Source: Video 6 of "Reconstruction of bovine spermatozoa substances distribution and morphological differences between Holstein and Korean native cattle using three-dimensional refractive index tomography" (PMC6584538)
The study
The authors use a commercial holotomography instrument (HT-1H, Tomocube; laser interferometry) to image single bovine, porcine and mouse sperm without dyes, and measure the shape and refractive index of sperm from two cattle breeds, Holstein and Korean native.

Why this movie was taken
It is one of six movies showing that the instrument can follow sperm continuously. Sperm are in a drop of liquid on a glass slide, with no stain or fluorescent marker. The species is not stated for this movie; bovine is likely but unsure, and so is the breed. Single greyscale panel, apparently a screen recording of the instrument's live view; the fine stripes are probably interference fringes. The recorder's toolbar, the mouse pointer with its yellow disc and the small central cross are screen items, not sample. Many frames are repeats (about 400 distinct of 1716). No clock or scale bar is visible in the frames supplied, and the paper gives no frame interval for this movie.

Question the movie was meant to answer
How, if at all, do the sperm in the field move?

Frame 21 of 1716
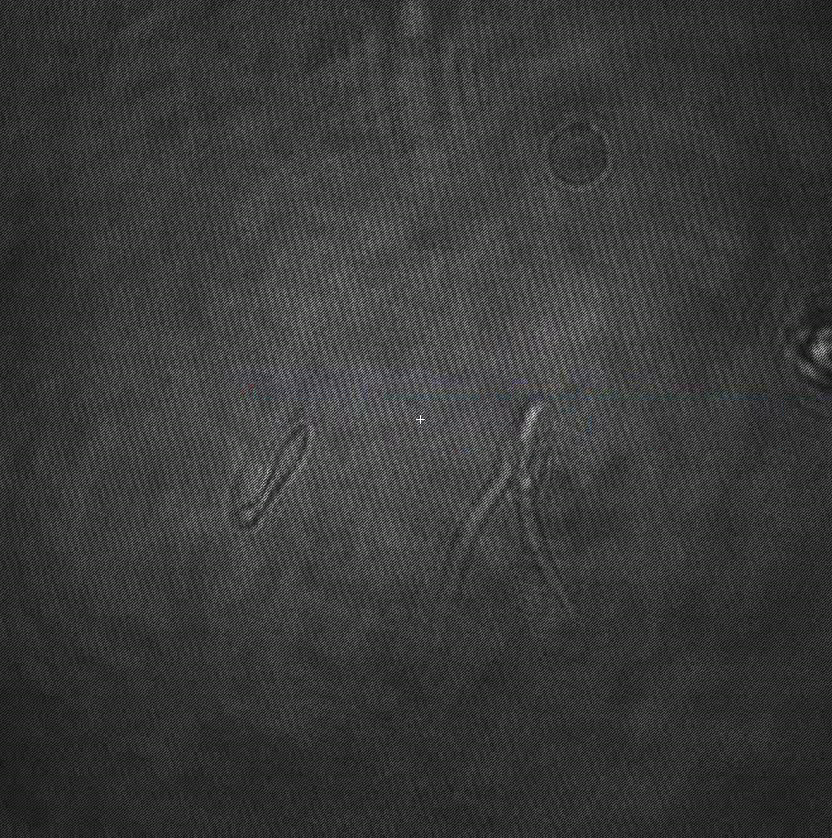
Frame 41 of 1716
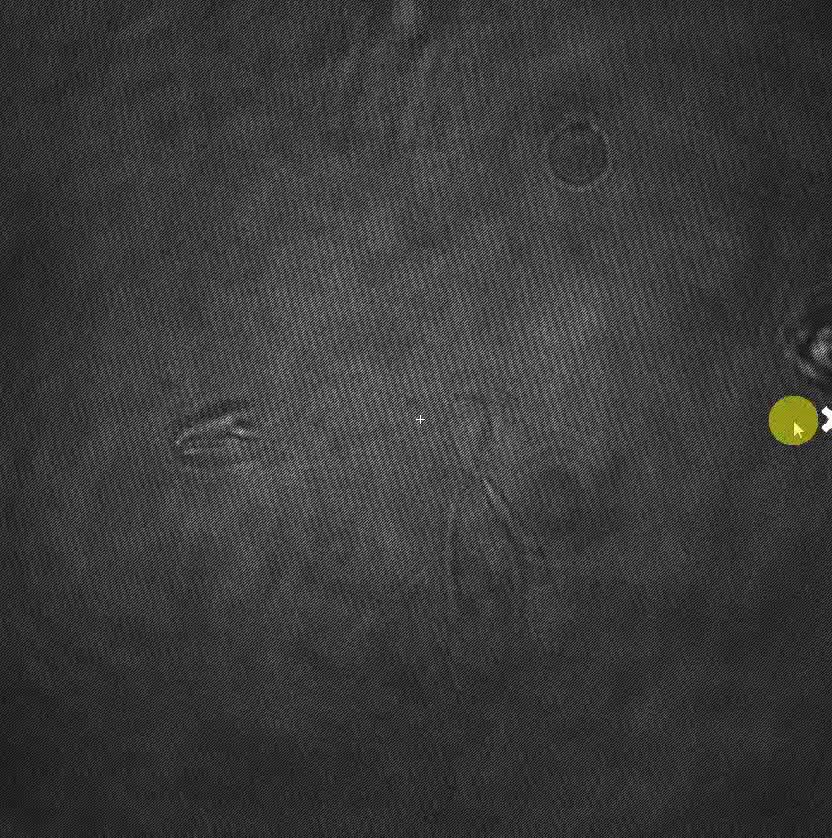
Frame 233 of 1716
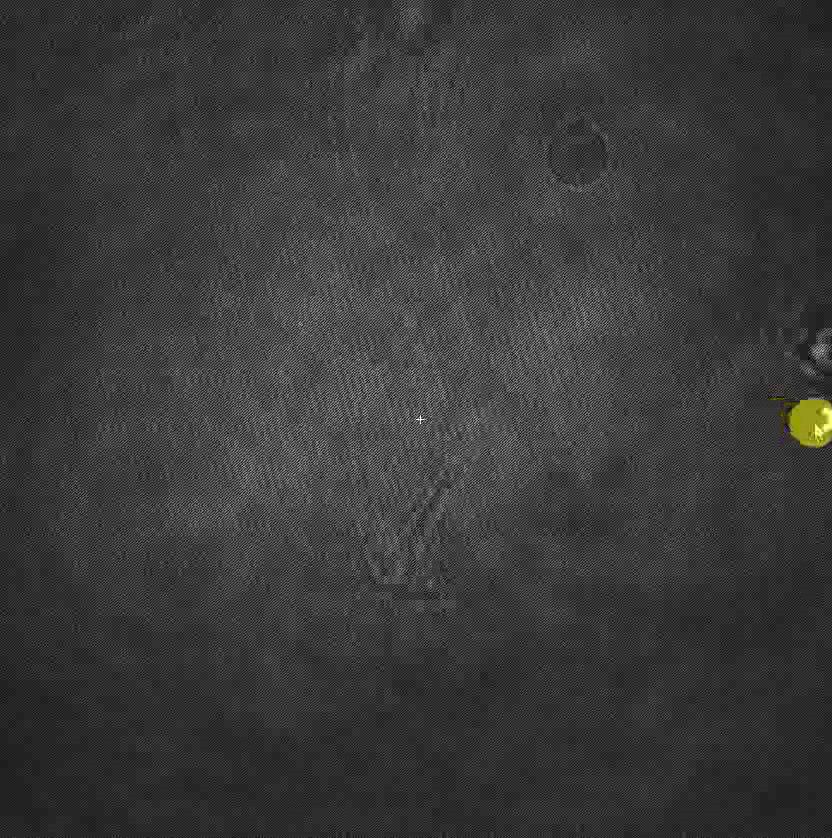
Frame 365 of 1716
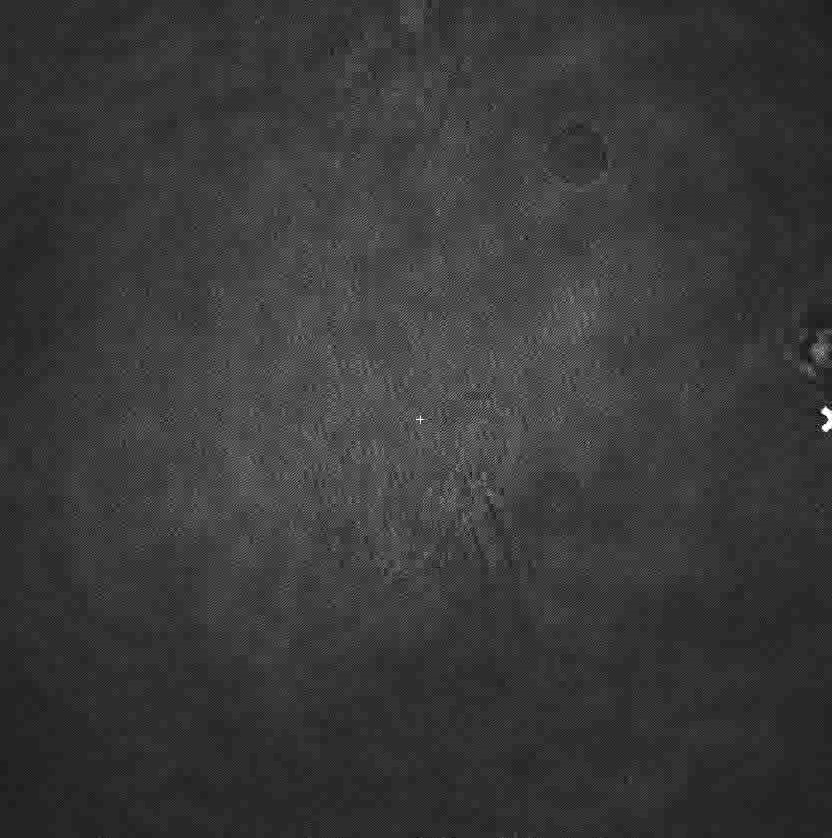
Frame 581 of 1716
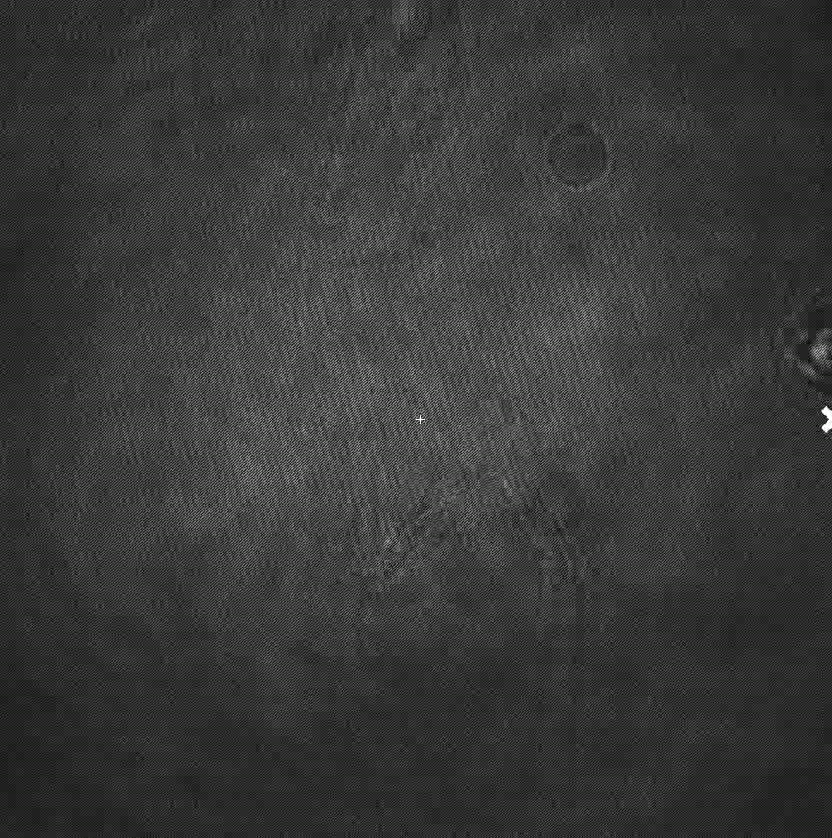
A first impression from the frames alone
One motile head carries two flagella that bend differently. A fork leaves one head outline in sharp views from beginning to end (for example frames 21, 636, 1321 and 1370). The two arms often differ in curvature and focus, so both probably have working dynein. In frame 1321 they look similar in length and diverge close behind the head. The fork stayed with this cell after its folded neighbour separated, so the second arm is not the neighbour's tail. Double-tailed sperm are a known defect. What is unusual here is seeing two tails beat on one live head, apparently out of step, in a cell that turns and makes little headway. Three causes remain open: two axonemes built on one neck, two sperm stuck at overlapping heads, or one flagellum split lengthwise behind the neck, which the notes did not consider. A frayed axoneme would probably give thinner, weaker arms than those seen, but the resolution cannot exclude it.

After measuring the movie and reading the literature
Sperm with a forked tail, probably a pair
One sperm in one movie shows two tails leaving the back of what looks like a single head, but two ordinary sperm stuck together head over head explains this at least as well as one sperm born with two tails.

What could not be tested comes first. Nothing in this movie counts the heads, necks or axonemes of the forked cell, and images come too seldom to follow the beat. 'One head' and 'out of step' are therefore inferences about 1 cell in 1 movie.

The fork itself is real. By eye it appears in 17 sharp frames, from 22 to 1429. Measured behind the neck, two separated arms beat random background in 3 of the 5 frames with their own background test: 22, 25 and 28. Frame 1345 narrowly fails for one arm, and 1321 fails for its left arm. The frames that pass are all early. That the fork outlasts the neighbour's separation is seen in 889, 1321, 1345 and 1429, but mainly by eye.

Simple artefacts are unlikely, though not all excluded. Frames 22 and 25 are not mixtures of the adjacent images; frame 28 is less clear, and 31, 34 and 61 do share content with a neighbour. Averaging inside one exposure was not testable, but the head shifts between images without doubling, and single-tailed sperm in MOESM5 show no fork. Arm contrast runs from 0.6 to 1.3 of a control tail, which argues against half-strength arms in 22 and 28 but not in every frame.

What carries the two tails is open. Face-on, one outline of ordinary size with nearly one apex is seen, which fits a double-tailed cell. In frame 22 the arms have offset roots, and some edge-on views show two bars with an arm from each side, which fits two heads; but tilted single heads also give bands. A similar fork occurs in 1 of 5 other movies, the one captioned 'two sperm with head sticking together', although the caption may refer to that cell and its neighbour instead. Bovine sperm readily pair head to head and stay motile (PMC7463926). If the movie is bovine, the common event is preferred: a superposed pair, about 55%, against about 33% for one head with two tails.

Within an image the arms differ in curvature and focus. That may reflect different beat planes rather than different phase, and one arm might be passive.

The paper does not describe the fork, and Fig. 1, the only figure cited with these movies, shows single-tailed sperm. Both leading causes are known kinds, so what is left as new is small: a label-free view of one such cell. A tomogram would settle it.

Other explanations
1. One head with two tails, a known defect (about 33%). For: one head outline, near-common apex in frames 25, 28 and 49. Against: offset roots in frame 22, double bars edge-on; assumed rarer than pairs (established knowledge, no frequency found). Needed test, number of heads and necks by tomogram: cannot be run.
2. One flagellum split lengthwise (about 5%). Against: the fork begins at the neck and the arms in frames 22 and 28 are 0.8-1.3 of a control tail. For: arms in 25, 1345 and 1429 fall to about 0.6-0.7, so half-strength arms are not excluded by contrast alone.
3. Blended exposures or a diffraction double (about 7%). Against: in frames 22 and 25 regression on the adjacent frames gives coefficients of 0.19 or less, against 0.5 for a synthetic blend; the head turns and shifts by tens of px but is not doubled; single-tailed sperm in MOESM5 and the neighbour in MOESM6 are not forked; defocused beads show single rings (supplied sheets, frames 993-1045). For: frame 28 has 0.31 on the next frame; frames 31, 34 and 61 have 0.51-0.56; frames 61, 697 and 1369 show more than two strands. The test uses frames 3 apart and cannot see averaging inside one camera exposure.
4. The neighbour's tail overlapping: may supply strands in frames 637-769; made unlikely by 889, 1321, 1345 and 1429, by eye.

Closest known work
Nearest opened: PMC7463926 (passages), bovine head-to-head agglutination, mostly pairs, about 20% after 1 h, motile, often seen attached to the slide. Same: beating bull sperm joined at the heads. Differs: low-power counts; here the two heads, if two, are not resolved. Left as new: only a label-free, higher-power view of 1 such cell, with near-complete overlap if it is a pair.
PMC6584538 (passages): sibling movie MOESM6 with a similar fork.
Not opened: PMC6199306, 3D holographic tracking of single bovine sperm; PMC3973360, coupled flagella in an alga.
From memory only, not found by search: Woolley and others 2009 on synchrony between flagella of bull sperm joined by the heads. Double-tailed sperm as a standard defect is established knowledge; a check gave no direct paper.

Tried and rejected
Frame-blend regression with a synthetic positive control: against blending in 22 and 25, less clear in 28, not in 31, 34 and 61. Edge-on head bars against single-head controls: not decisive, since controls also band. Arc profiles: 745 failed and 889 gave only one strong ridge. A cross-section contrast measure returned no output and is not used. Phase between arms could not be tested: only about 400 of 1716 frames are distinct (given), and the one distinct-frame count I made is confounded by codec changes. The call limit left no room to rerun these. Searches for live double-tailed sperm gave no direct match.

